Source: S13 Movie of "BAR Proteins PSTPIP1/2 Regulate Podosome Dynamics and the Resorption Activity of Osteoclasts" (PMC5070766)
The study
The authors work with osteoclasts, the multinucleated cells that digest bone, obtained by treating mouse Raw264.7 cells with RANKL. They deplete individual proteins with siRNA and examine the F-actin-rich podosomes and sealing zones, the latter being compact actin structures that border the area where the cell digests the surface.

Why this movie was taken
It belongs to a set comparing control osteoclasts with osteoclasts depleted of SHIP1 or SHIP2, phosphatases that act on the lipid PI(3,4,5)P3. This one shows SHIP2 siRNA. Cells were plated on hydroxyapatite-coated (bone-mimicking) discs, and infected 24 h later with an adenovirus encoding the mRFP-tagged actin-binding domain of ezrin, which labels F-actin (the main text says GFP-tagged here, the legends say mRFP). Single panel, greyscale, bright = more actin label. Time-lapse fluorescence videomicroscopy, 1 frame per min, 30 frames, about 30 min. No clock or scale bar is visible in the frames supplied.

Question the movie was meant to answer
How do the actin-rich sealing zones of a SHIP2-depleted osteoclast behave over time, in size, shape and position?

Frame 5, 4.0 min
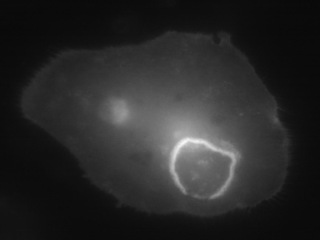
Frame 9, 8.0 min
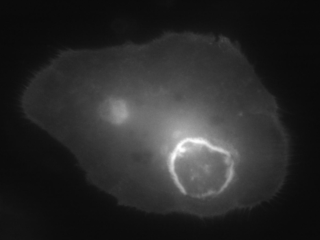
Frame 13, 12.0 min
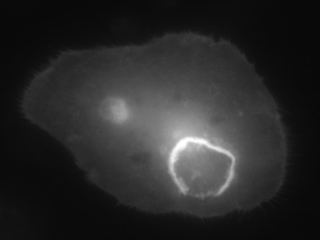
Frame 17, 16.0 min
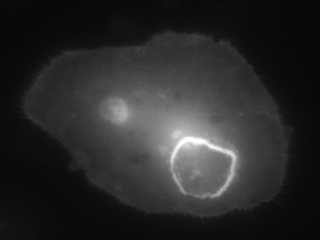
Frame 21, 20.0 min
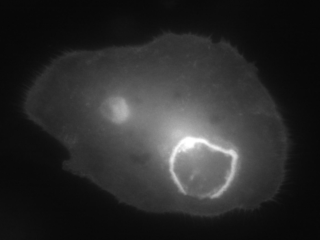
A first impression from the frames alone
An inner actin band starts at both ends, ends mid-side as a double strand, and the seal is rebuilt on its old path. Seen: inward fraying begins near the thin arc at 11 min and at the shoulder at 12 min. At 13 min an inner band runs along the side, and at 14 min only a compact double strand remains midway while the lower rim nearly vanishes. By 16 min a thin rim lies close to the old line, so the inner strand did not become the new seal. Inference: two activity fronts may have met and annihilated, as excitable waves do elsewhere, while residual adhesions kept a memory of the path. Separate bursts or a collapsing membrane fold could look alike.

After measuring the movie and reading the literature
A stable bone-cell seal peels inward and returns
In a bone-digesting cell lacking SHIP2, one side of the apparently static actin seal peels inward for about three minutes, ends first and middle last, and then refills on its old line, where parts of the rim had stayed faintly visible.

What speaks against the first reader's inference comes first. Fronts that meet and annihilate need the ends-first order to recur and need faster imaging. The order appears in 1 of 4 excursions counted; the other flank of the same ring ran middle-first. Imaging at one frame per minute cannot follow a front, and adhesion memory cannot be tested with an actin probe alone.

The event itself is real. Between 11 and 16 min, part of the left flank of the seal comes undone inward and is restored, with no drift, splice or frame anomaly. At 12 min extra actin lies inside both ends of the flank while the middle is near baseline; at 13 min the band is continuous; at 14 and 15 min only the middle remains; at 16 min it is gone. Rim prominence near the thin arc falls from 59 to 4 and recovers. Midway the rim holds one minute longer and then gives way. In outer sectors a faint rim stays within half a pixel of the old line; in some middle sectors no separate rim peak can be found for one or two frames. Afterwards all six side sectors peak on the old line.

Excursions of this kind, without the two-ended order, recur. A matched test found 4 on 3 of 4 knockdown rings: two flanks here, one ring each after PSTPIP1 and PTPN6 depletion, none after SHIP1 depletion. None was found on 3 control rings, but those moved too much for a return to a fixed line to be judged. The effect of depletion is therefore untested. A broader scan counted 26 inward and 6 outward sector-events, with a search range favouring inward.

My reading is a local inward excursion on a kept path (0.7). Retained adhesions or an etched mineral edge could keep the path; neither was imaged. Unequal bursts are the likeliest driver, with a slipping belt, a membrane fold or meeting fronts still possible.

The paper reports reduced dynamics from diameter, and its stills skip this event (Fig 4; Fig 5F). The nearest known work shows locally synchronised actin oscillations in positionally stable sealing zones (PMC9255968); wave ideas (PMC5979552) and arrest at adhesive edges (PMC3230604) also exist. What is left as new is narrow: a strand moved about 1.5-2 um inward along a flank, and the seal returned to its line, so a static diameter does not mean inactive actin.

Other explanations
1. Two excitable fronts that meet and annihilate. For: ends-first onset and closure in this event, no pass-through. Against: 1 of 4 excursions only. The right-flank event in the same ring has the opposite order: weighted time 6.6 at 20-30 deg in its middle, 7.3-7.8 at both sides, although late values there include slow rim recovery. S2 and S7 show no ends-first order at 20-degree sectors. Closure falls between two frames and the middle stays bright for two more minutes. 0.15.
2. Local bursts starting nearly together and lasting different times. For: 1 min sampling, patchy flares at upper left and right, both time orders seen. Against: orderly contraction over frames 14-16. 0.4.
3. Membrane fold or ruffle collapsing in the ring. For: compact folded look at frames 14-15, widefield, no membrane marker. Against: rim actin falls in the same sectors. 0.2.
4. Belt slips inward mechanically, held middle last. For: middle rim intact to frame 14. Against: a rim trace stays at the outer sectors. 0.2.
5. Focus, drift or display artefact. Against: a check. Below 0.03.
These concern the driver and all allow a kept path.

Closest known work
Nearest: PMC9255968 (passages opened), human osteoclasts on bone. Same: cores stable for 30 min with actin oscillations along the sealing zone, locally synchronised within about 0.7 um, a period near 100 s. Differs: no many-micrometre strand moving inward with rim loss and recovery in the passages read. That geometry is what is left as new.
PMC5979552 (opened): review proposing actin waves or flow organise the sealing zone; same idea, no meeting fronts shown in a sealing zone.
PMC3230604 (passages opened): seals expand outward, an adhesive edge arrests them and one vinculin band remains; supports pinning, but motion is outward.
PMC1779809 (passages opened): inner and outer plaque bands; rapid 1-min actin reorganisation on bone.
PMC11079865, PMC8479871 (listed in a check, not opened): curvature pins or guides PIP3/membrane waves in Dictyostelium.

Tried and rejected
Against the reading or not usable:
- Ends-first closure failed to repeat: right flank of the same ring runs middle-first.
- The 10-ring scan gave 26 inward and 6 outward sector-events, with unequal search range and small-ring ambiguity; used only as support.
- S12 ring: 0 returning excursions. Controls: 0 of 3 rings, but held line in only 6-13 of 18 sectors, windows of 8 frames in S1, non-round rings, so no claim about controls.
- First polar unwrapping failed at the lower gap, replaced by a check. The hand-placed S7 line is superseded by checks.
- Ring-mask overlap (first-to-last 0.03-0.09 in controls, 0.32-0.50 in knockdowns) is affected by brightness rise; coarse only.
- Lower end starting at 11 min is only 1-2 SD.
Tests that could not be run: faster imaging, adhesion, membrane or substrate marker, more SHIP2 cells.
Searches cover titles and abstracts in open PMC only.

